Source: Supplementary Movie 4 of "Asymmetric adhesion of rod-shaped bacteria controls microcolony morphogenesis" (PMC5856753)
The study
The authors use laser ablation, force microscopy and simulations to study how rod-shaped bacteria adhere to a surface while they grow and divide into microcolonies.

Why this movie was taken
To follow single wild-type E. coli over successive divisions without contact between sister cells. Bacteria are confined between an agarose pad and a glass coverslip. After each division, one of the two daughters is destroyed with a pulsed UV laser (349 nm). Left panel: one-sided mode, ablation always on the same side as the previous one, so the remaining cell keeps the same, ageing old pole. Right panel: two-sided mode, ablation on the side opposite to the previous one, so the old pole is renewed each generation. Red dots mark new poles, blue dots old poles; pole history can only be known after a first division. Correlation (transmitted-light) images, no fluorescence. Clock in hours:minutes, 00:00 to 04:04. The description says 3 min between images, but 62 frames over this clock suggest about 4 min. White scale bar, length not available.

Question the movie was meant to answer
As the remaining cell elongates, how do its two poles and its centre move relative to the surface, and does this differ between the two ablation modes?

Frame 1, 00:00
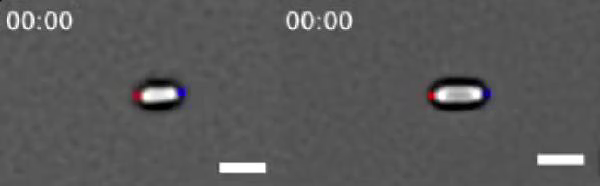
Each panel holds one E. coli rod pressed between agarose, which feeds it, and the glass it can adhere to. From other work, E. coli lengthens by inserting new peptidoglycan along its side wall, guided by MreB, while the polar caps stay nearly inert. FtsZ then directs a mid-cell septum that becomes one new pole in each daughter, so every cell carries a newly made pole and an older one that may have had longer to build up adhesive contacts.

Growth therefore serves as a test of adhesion. If a rod is held evenly, its centre should stay put while both poles advance equally; if one pole grips harder, that pole should lag and the centre should drift away from it. Removing a sister after each division also takes away the pushing between neighbours, and the choice of sister lets the old pole age or be replaced.

At the start both cells are isolated and straight, with no visible constriction, so neither is clearly dividing. The one-sided cell is shorter, probably earlier in its cycle, while the two-sided cell is somewhat longer. Both already carry pole labels, which implies a known earlier division or labels assigned afterwards. A single frame cannot yet show adhesion or pole movement.

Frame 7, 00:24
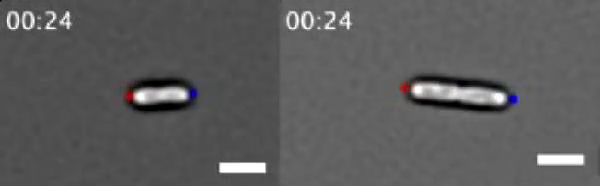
Both cells are inserting new side wall, and the two-sided cell has come to the brink of division. It nearly doubles in length at a fairly steady pace, and by 00:24 a mid-cell notch appears, most likely the FtsZ-guided septum drawing in the envelope where two new poles will form. The one-sided cell gains a little under half its length. It adds only about 13% in the first 16 minutes, then elongates at a pace much closer to its neighbour's. An early stage of the cycle would not slow wall growth this much, so it was probably in a lag, recovering from handling, an earlier ablation or a change of medium.

The two-sided cell's poles move outward by almost equal amounts while its centre stays put, so neither pole is acting as a dominant anchor. From about 00:12 the rod also tilts, by some 8° in all, so its contacts let it pivot, perhaps because grip is uneven or growth slightly bends it. In the one-sided cell, the end marked old advances slightly more than the other, but the difference is small. No division has yet been seen, so the movie itself does not establish which pole is older. No ablation is visible yet.

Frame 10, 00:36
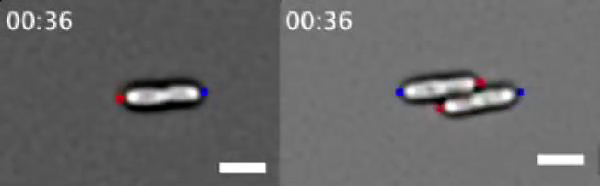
The two-sided cell has divided, and its daughters have slid past each other into a partly side-by-side pair. Septation probably finished around 00:28, when the notch deepened and the ends meeting there were relabelled as new poles; both outer ends now count as old, including the one previously marked new. At first the daughters push each other outward. By 00:32 their new poles have slipped sideways, and by 00:36 they overlap clearly while the old poles have stopped advancing and even retreat slightly.

Each daughter turns by roughly 13–16° about a point some third of its length in from the old end: the new poles swing far sideways and the old poles swing less, the opposite way. That is expected if contacts along the old half resist motion while the freshly split, probably weakly attached, new poles give way. In other work, E. coli daughters slide side by side on agar but rarely on a gel that they hold less strongly, so grip on the substratum helps produce this arrangement (PMC2818839). No ablation has occurred yet, so this is not yet the isolated-cell test.

The one-sided cell lengthens by about a third, its mid-cell waist probably an early constriction. The end marked old again advances only slightly more than the other, so no dominant anchor is evident.

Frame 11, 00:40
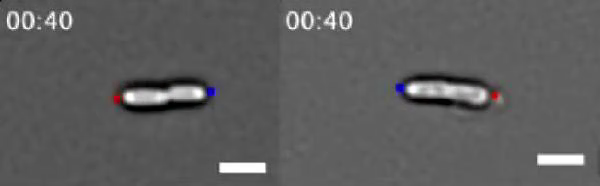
The two-sided lineage is back to a single cell: one daughter has been ablated, presumably losing its turgor and contents as the laser breached its envelope, and only faint remnants persist beside the survivor. Freed from its sister, the survivor swings through roughly twelve degrees and bends slightly into the vacated space. Its new pole moves sideways and outward, while its old pole shifts only slightly sideways and barely advances. Nearly all the lengthening therefore appears at the new end, as expected if the old pole grips harder. Release of contact stress, or tethering to the dead sister's remains, could also pull the new pole this way, so the next frames, without a live neighbour, are the cleaner test.

The one-sided cell's mid-cell constriction deepens and its halves become slightly offset, so septation is advanced, though separation is not yet evident. It lengthens by about an eighth, and the end marked old advances nearly twice as far as the other. Its two ends are therefore held unequally, but no division of this cell has been seen, so this cannot be read as evidence against firmer grip at a truly older pole.

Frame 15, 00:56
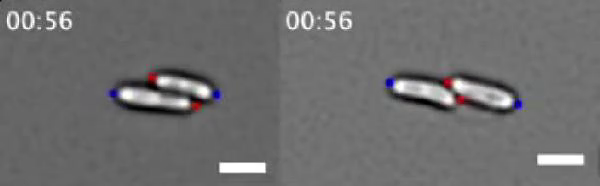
Both lineages complete division, and before that the isolated two-sided survivor gives the cleanest adhesion test so far. From 00:40 to 00:48 it lengthens by roughly a quarter with no live neighbour pushing it. Its new pole advances at least four times as far as its old pole, so its centre drifts toward the new pole. Counted through septation at 00:52, when the old end creeps outward as well, the ratio is nearer three. This supports a firmer but incomplete grip at the old pole. Rebound from the ablation may contribute, and the new pole is also growing into space its sister had already opened under the agar, which may be easier to enter.

Its mid-cell constriction deepens, and new poles are marked at 00:52, about 24 minutes after the previous division. By 00:56 these slip past each other, but the outer old poles also swing the opposite way, so the daughters do not pivot strictly about fixed old poles.

The one-sided cell, its constriction now confirmed, has new poles by 00:44. As the daughters elongate, their new poles slide past each other into extensive overlap. One old pole first moves outward, then retreats by 00:52, probably yielding to contact forces. No ablation is visible here.

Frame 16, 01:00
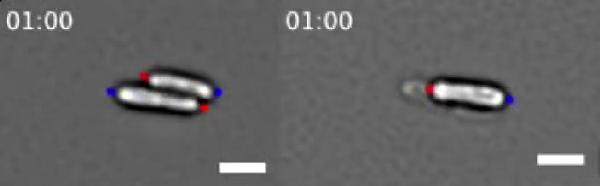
The two-sided lineage is single again: the laser has killed one daughter, leaving a faint, shrunken envelope that has presumably lost its turgor and contents. If the protocol was followed, the survivor's old pole dates only from the previous division.

The survivor lengthens by about a tenth, swings roughly ten degrees toward its former sister's axis and shifts bodily into the vacated space. Its new pole leads, but its old pole is also dragged inward, so this old pole does not hold as a fixed anchor, unlike after the first ablation. The shift exceeds what growth alone could give in one interval. Release of contact stress, or a pull from the collapsing sister still touching the new pole, probably drives it, perhaps against a young, weak grip.

In the one-sided pair, both daughters lengthen by roughly 13–15%, almost entirely at their new poles, which slide further past each other while the old poles barely move. This fits firmer old-pole grip, but sister contact persists because neither has been ablated.

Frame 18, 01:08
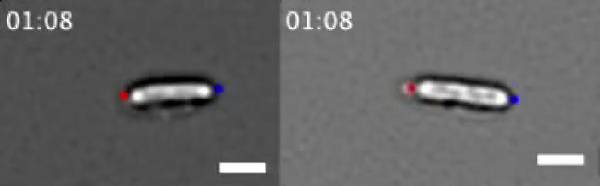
The one-sided lineage becomes a single cell at last, and its survivor pivots around its old pole. While the sisters are still paired at 01:04, each keeps elongating almost wholly at its new pole. By 01:08 the longer daughter has been ablated, leaving a faint, presumably emptied envelope. The survivor, about an eighth longer, swings roughly 13° and bends into the vacated space, its new pole sweeping outward and sideways while its old pole hardly moves. That suggests the old pole grips the surface more firmly, although release of contact stress or a pull from the collapsing sister probably powers the swing.

The isolated two-sided cell lengthens by about 30% in 8 minutes with little rotation. Its new pole advances three to four times as far as its old pole, so its centre drifts toward the new pole. Even this recently formed old pole therefore seems the better anchor during steady growth, making its earlier displacement look mainly like a response to ablation. The dead sister's remnant stays put as the new pole grows onto it, though a tether cannot be excluded.

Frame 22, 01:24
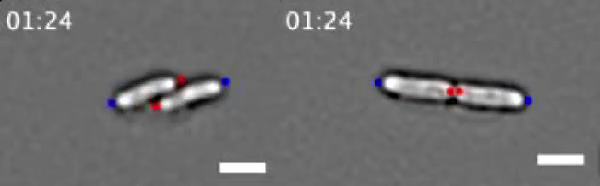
Both lineages reach division again, and septation frees the one-sided pair to slip. Before that, its isolated cell lengthens by about a quarter (01:08 to 01:20) as the mid-cell constriction deepens. The new pole advances at most about one and a half times as far as the old pole, so the centre drifts only slightly toward the new pole. The old pole here is a weak anchor that creeps outward almost as fast as its partner.

New poles are marked at 01:20. Within four minutes the daughters slide past each other, each turning by about 13°. Their new poles travel three to four times as far as their old poles, which retreat slightly. Probably elongation against gripping outer ends compressed the pair, and cutting the septum removed the link keeping it straight, though contact mechanics alone could contribute.

The two-sided cell lengthens by nearly half, its new pole advancing more than twice as far as its younger old pole. It divides around 01:24, some 32 minutes after its last division, and its daughters remain end to end. Neither lineage is ablated here. The younger old pole held better than the older one over these cycles, the reverse of what grip growing with pole age would give.

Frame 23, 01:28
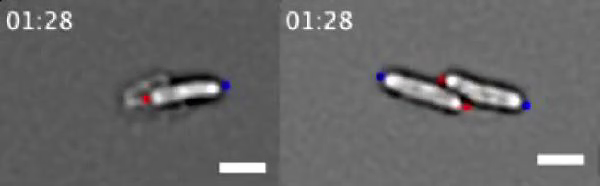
The one-sided lineage is a single cell again, and its survivor relaxes around its old pole. The laser has reduced the sister to a pale, shrunken envelope, presumably without turgor or contents. The survivor lengthens by about a tenth and turns back roughly 9°, undoing most of the tilt it gained while slipping past its sister. Its new pole travels over three times as far as its old pole, which shifts slightly sideways without advancing. This again fits firmer old-pole grip, though lost contact stress or a pull from the remnant beside the new pole probably powers the turn.

The two-sided daughters, end to end four minutes ago, have now buckled into partial overlap, turning by about 14° and 9°. Their new poles move three to four times as far as their old poles, which swing slightly the opposite way. Each cell therefore pivots near, but not exactly at, its old pole, suggesting anchorage spread over that end. The outer ends no longer separate although both cells have lengthened. In another movie of this study, taken every second, an intact pair buckled by 12–17° within about 15 seconds with almost no growth, so the slip here may likewise be a quick release of compression stored before the septum parted. Both lineages slip this way after division, so the modes still look alike.

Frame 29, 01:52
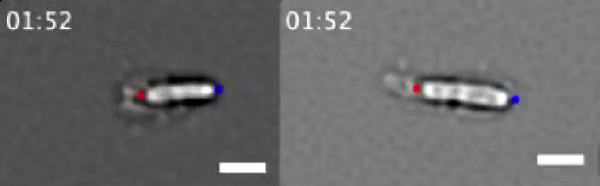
The two modes now begin to differ, though in one cycle only. From 01:28 to 01:40 the one-sided survivor lengthens by nearly 40% and its new pole advances at least six times as far as its ageing old pole, a strong anchor. The two-sided survivor, after the ablation seen at 01:32, first swings about 12° and its old pole is dragged inward. By 01:44 that younger old pole has crept outward about half as far as the new pole, suggesting weaker grip or recoil from the drag.

Both lineages divide about 24 minutes after their last division, with new poles marked at 01:44 (one-sided, its daughters slipping sideways by 01:48) and 01:48 (two-sided, still end to end).

By 01:52 each has lost a sister, on the expected side, and both survivors shift toward the faint remnant, old poles included. Even the aged pole slides, so adhesion yields to sudden forces, probably lost contact stress or a pull from the collapsing sister.

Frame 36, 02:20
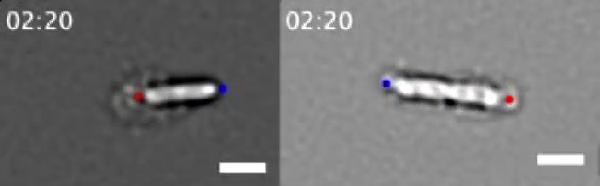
Both lineages complete another growth, division and ablation cycle, and the contrast seen between the modes from 01:28 to 01:44 does not repeat. Between 01:52 and the next septum, the one-sided cell's new pole advances about two and a half times as far as its aged old pole, while the two-sided cell's moves about four times as far as its younger one. Grip therefore varies between cycles as well as with pole age.

The two-sided cell divides at 02:04, only 16 minutes after its last septum and its shortest cycle so far. By 02:08 it has lost the opposite-side daughter, and the survivor's old end, which was the new pole until 02:04, has been dragged inward. The survivor lengthens by about half by 02:20, with that pole creeping outward more than half as far as the fresh one, perhaps because its contacts are young or because it is recoiling from the drag.

The one-sided cell constricts, with new poles marked at 02:12, about 28 minutes after the last. By 02:16 its sister is a faint remnant, and the survivor shifts bodily toward it, old pole included. Growth then resumes mostly at the new pole, so the aged pole holds against steady growth better than against abrupt release or pull.

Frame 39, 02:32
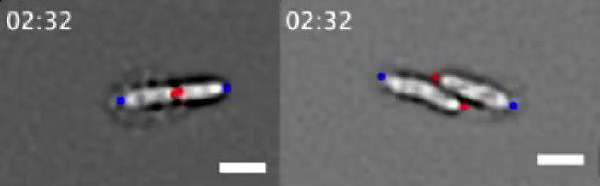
Both lineages reach division, and the two-sided pair again slips sideways once the septum lets go. Its daughters are marked at 02:24 and at first push apart, each old pole moving outward by 02:28 as the new poles begin to offset. By 02:32 they overlap clearly. Over those last four minutes the new poles travel about three times as far as the old ones, which retreat slightly and swing the opposite way. Growth therefore first spreads the pair, then goes into sliding, probably because compression between two resisting outer ends outgrows the weak link at the fresh poles. Contact mechanics could do part of this.

The one-sided cell lengthens by a bit over a quarter, its new pole advancing two to four times as far as its aged old pole, which creeps outward until 02:28 and then stops. It divides by 02:32, about 20 minutes after the last time, its daughters still in line. The aged pole is still a partial anchor. No ablation is visible here.

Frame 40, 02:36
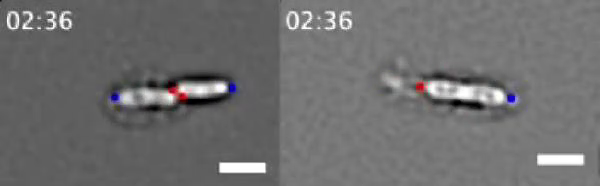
The two-sided lineage is single again, and its survivor swings back once its sister no longer presses on it. The laser has left only a faint, crumpled envelope beyond the new pole, presumably emptied of turgor and contents. The survivor lengthens by about an eighth and turns roughly 13°, undoing much of the tilt it gained by slipping. Its new pole sweeps outward and sideways about two and a half times as far as its old pole, which is displaced sideways but hardly along the cell axis. The old end thus resists sliding but not pivoting, as expected if contacts are spread along that half. Lost contact stress or a pull from the remnant probably powers the turn.

The one-sided daughters still push each other apart: both outer old poles advance by about as much as the new poles slide past each other into slight overlap. Even the aged pole therefore yields to sister contact, while the severed septum now permits sideways slip. Neither of these daughters has been ablated yet.

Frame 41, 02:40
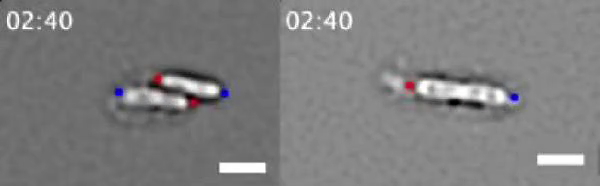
The one-sided daughters stop pushing each other apart and buckle into a side-by-side pair, the same sequence the two-sided pair followed after its 02:24 division. Each lengthens by roughly 13–16%, yet their old poles now retreat inward. Both cells turn the same way, by about 9° and 15°, and their overlap grows to about half a cell length. The new poles travel about twice as far as the old ones, which swing the opposite way. Each cell therefore pivots nearer its old end but not at it, so even the aged pole slips under this load. Probably compression built up until the weakly held new poles gave way; contact mechanics could contribute.

The two-sided survivor, with no live neighbour, lengthens by about 14% and barely rotates. Its new pole advances about three times as far as its old pole, growing onto the sister's stationary remnant. If the remnant acts mainly as an obstacle, it should bias growth the other way, and the asymmetry favours firmer old-pole grip. A tether to the remnant would bias growth toward it, however, and so would an easier path: the dead sister leaves space already opened under the agar, and furrows pressed into gel guide moving cells of other bacteria (PMC5253354).

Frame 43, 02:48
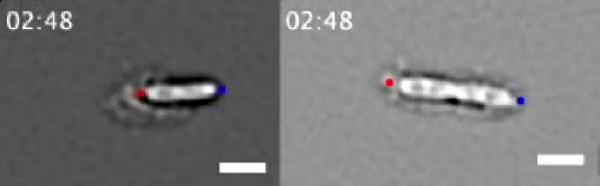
The one-sided lineage is single again, and its survivor pivots around its aged old end before growth resumes mainly toward the new pole. By 02:44 the laser has reduced the sister to a pale, wrinkled envelope, presumably without turgor or contents. The survivor swings about 15° into the vacated space, undoing its slip. Its new pole travels over three times as far as its old pole, which still slides slightly inward, so the aged grip yields again to a sudden release or a pull from the remnant. In the next four minutes the cell lengthens by about 11% with hardly any rotation, its new pole advancing roughly two and a half times as far as the old one.

The two-sided cell lengthens by about a quarter, its new pole advancing nearly three times as far as its younger old pole. During steady growth the two modes thus show similar partial anchoring. By 02:48, 24 minutes after its last division, the faint mid-cell waist shows that constriction is under way, and the rod is about as long as in its recent divisions, so septation is probably well advanced.

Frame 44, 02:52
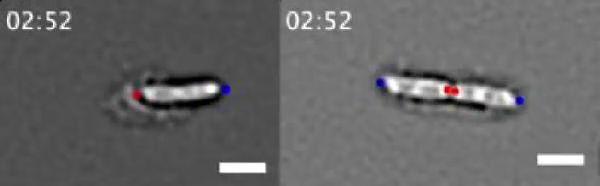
The two-sided cell completes another cycle. New poles are marked at mid-cell at 02:52, about 28 minutes after its last division. In these last minutes before separation the rod lengthens by only about 6%, but nearly all the advance is at what was until now the new pole, while the old pole stays put or slips back slightly. The old half therefore still seems the better anchor as septation finishes. The daughters are nearly equal and remain in line, so the fresh junction has not yet slipped.

The isolated one-sided cell lengthens by about 9%, but now its aged old pole creeps outward about as far as its new pole, so its centre hardly drifts. Its grip is thus only partial even without a live neighbour. The sister's remnant at the new pole may also resist advance there. These displacements are small, so one interval does not overturn the earlier bias.

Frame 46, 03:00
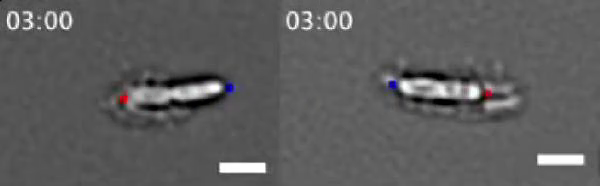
The two-sided survivor has its young old pole's grip overcome when its sister is killed. Until 02:56 the daughters, just beginning to offset at their new poles, push each other's old poles outward about equally. By 03:00 the laser has left one as a pale, collapsed envelope, and the survivor shifts toward it by roughly a quarter of its length, old pole included. That is between three and four times the preceding outward push. Release of stored stress could supply much of it: in another movie of this study, an intact pair that buckled after its septum parted drew its old ends inward by about 14–20% of a daughter's length within 100 seconds, with nothing killed. Here the shift is larger and almost without rotation, and the remnant's outer end stays near its former place, so a still-attached, shrinking envelope may also have pulled the survivor in.

The one-sided cell lengthens by about a fifth, its new pole advancing at least three times as far as its aged old pole. The equal creep before 02:52 was thus brief, and partial old-pole anchoring persists. A mid-cell constriction deepens, 28 minutes after its last division.

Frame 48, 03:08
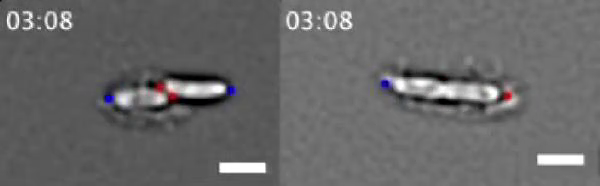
The one-sided lineage divides again, and its daughters start to slip while still pushing apart. New poles are marked at 03:04, about 32 minutes after the last division. Just before separation the aged old pole moved little while the opposite end took most of the elongation, so anchoring persisted through late septation. By 03:08 both old poles have moved outward, the aged one less. The new poles have stepped past each other into slight overlap, and each daughter has turned the same way by roughly 5–7°. Probably the severed septum gives way before the outer contacts have stopped yielding.

The isolated two-sided cell lengthens by about 27% with almost no rotation. Its new pole first advances about five times as far as its old pole, then only about twice as far. The young old end is thus a partial anchor whose grip seems to weaken. Alternatively, residual pull from the collapsed sister exaggerated the early bias, or its stationary remnant now resists the new pole growing onto it.

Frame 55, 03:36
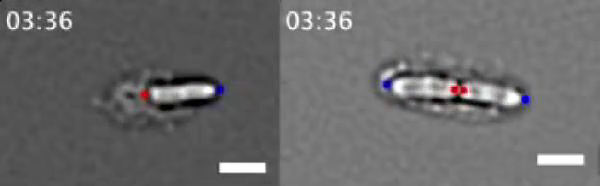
Both lineages complete another cycle, and steady growth again favours the new pole while killing a sister drags the old pole inward. By 03:12 the one-sided survivor lengthens by about 15% and shifts toward its sister's collapsed envelope, its aged pole sliding inward by nearly a tenth of a cell length. Alone until 03:28, it lengthens by almost half, its new pole, which meets the remnant, advancing about four times as far as the aged pole. New poles are marked at 03:32; by 03:36 a sister is gone and the aged pole is dragged inward again.

The two-sided cell divides at 03:12, its daughters pushing apart as they begin to offset. By 03:20 one is a remnant, and the survivor's old pole has also slid inward. Its new pole then advances just over twice as far as its old one, perhaps reflecting younger contacts, though earlier cycles varied as much. It divides at 03:32; by 03:36 the in-line daughters push both ends outward, the more recently formed one further, consistent with weaker grip.

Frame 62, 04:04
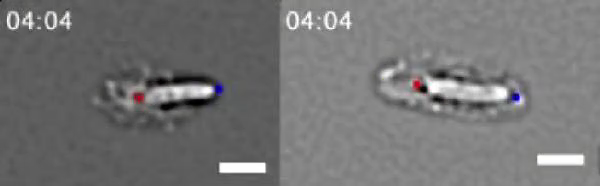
Both lineages run a last full cycle, and the aged pole again resists steady growth better than the younger one, yet not sudden loads. The isolated one-sided cell lengthens by about half until division at 03:52, roughly 20 minutes after its last. Its new pole advances three to four times as far as its aged pole, even though it pushes into its dead sisters' remains. The two-sided survivor, ablated by 03:40, has an old pole only one generation old, and its new pole advances just twice as far before division at 04:00, about 28 minutes after the last.

Each ablation undoes part of the hold. The aged pole slides inward by roughly a fifth of a cell length at 03:56, and the two-sided old poles by about a tenth at 03:40 and 04:04, probably through lost contact stress or a collapsing sister's pull. The aged pole therefore ends almost where it was at 03:36, creep and recoil cancelling. The last two cycles suggest that grip strengthens with pole age, but earlier cycles varied too much for one lineage per mode to establish it.

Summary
Each E. coli elongates by inserting side wall, divides at mid-cell and presses its growing ends against contacts with the surface. Over four hours the lineages divided at intervals of 16–36 minutes (one-sided from 00:44, two-sided from 00:28). In many pairs the daughters first pushed their outer ends apart, then their new poles slipped past each other (00:28–00:36, 02:24–02:32, 02:32–02:40). In others the pair had buckled by the next frame with no further push seen (01:24, 01:28), and some sisters were killed before any clear slip (02:56–03:00, 03:36–03:40). The outer ends thus yield a little, and once the septum parts the fresh junction gives way. Killing one daughter left a collapsed envelope. The survivor then swung around its old end (01:08, 02:44) or shifted bodily toward the remnant (01:00, 03:00). Between these events isolated cells usually extended mainly at the new pole, so their centres drifted that way (00:40–00:48, 01:00–01:08, 03:12–03:28). The aged one-sided pole crept outward during growth and recoiled inward at ablations, ending at 04:04 within about a tenth of a cell length of where it was at 01:00. Adhesion thus acts as partial, slipping anchorage biased toward the old end.

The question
Partly. During isolated growth after the first division, the new pole usually advanced about two to five times as far as the old pole, and the centre drifted toward the new pole, in both modes. Before the first divisions (to 00:24 or 00:40) there was no such bias, but pole age was not yet known then. Over whole isolated growth periods from 01:28, the new pole advanced typically three to five times as far as the aged pole in one-sided mode, and typically two to three times as far as the younger pole in two-sided mode. The ranges overlap: the aged pole held poorly at 01:08–01:20, about one and a half times, and worse than the younger one at 01:52–02:12. Grip that strengthens with pole age is therefore plausible but not established. The new pole always faced a dead sister's remains and the space it had opened under the agar, which could obstruct, pull or ease its advance. In another movie of this study, three undisturbed single cells also extended two to four times further at one end, so ablation is not needed for such asymmetry, although pole age is unknown there. Averaging many lineages would be needed.

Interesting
Survivors often move toward the killed sister, old pole included. At 03:00 the shift was three to four times the preceding outward push. I am confident of the movement, but not of its cause. Every-second imaging in another movie of this study shows an intact pair snapping sideways within about 15 seconds and drawing its old ends inward, so stored stress may explain much of the shift, with a collapsing, still-attached envelope adding to it. Ablating sisters before and after septum separation, imaged every second, would test this.

The aged pole creeps under growth and slides under sudden loads, yet stays near one place. Its contacts may break and re-form, or be spread along the old half; I am moderately sure of the behaviour. Traction imaging, labelled adhesins, and fimbrial or curli mutants could locate them.

After 01:00 the one-sided lineage elongated more slowly, doubling in about 27 minutes against about 23 in two-sided mode, and neither slowed steadily as the hours passed, so repeated ablation caused no evident cumulative growth damage. In other work, E. coli cells that inherit old poles grow more slowly (PMC546042), but here the gap did not widen with age, and different local conditions for two single lineages explain it as well. Many lineages on one pad would separate these. The one-sided cell also began with a lag, gaining only about 13% in its first 16 minutes.

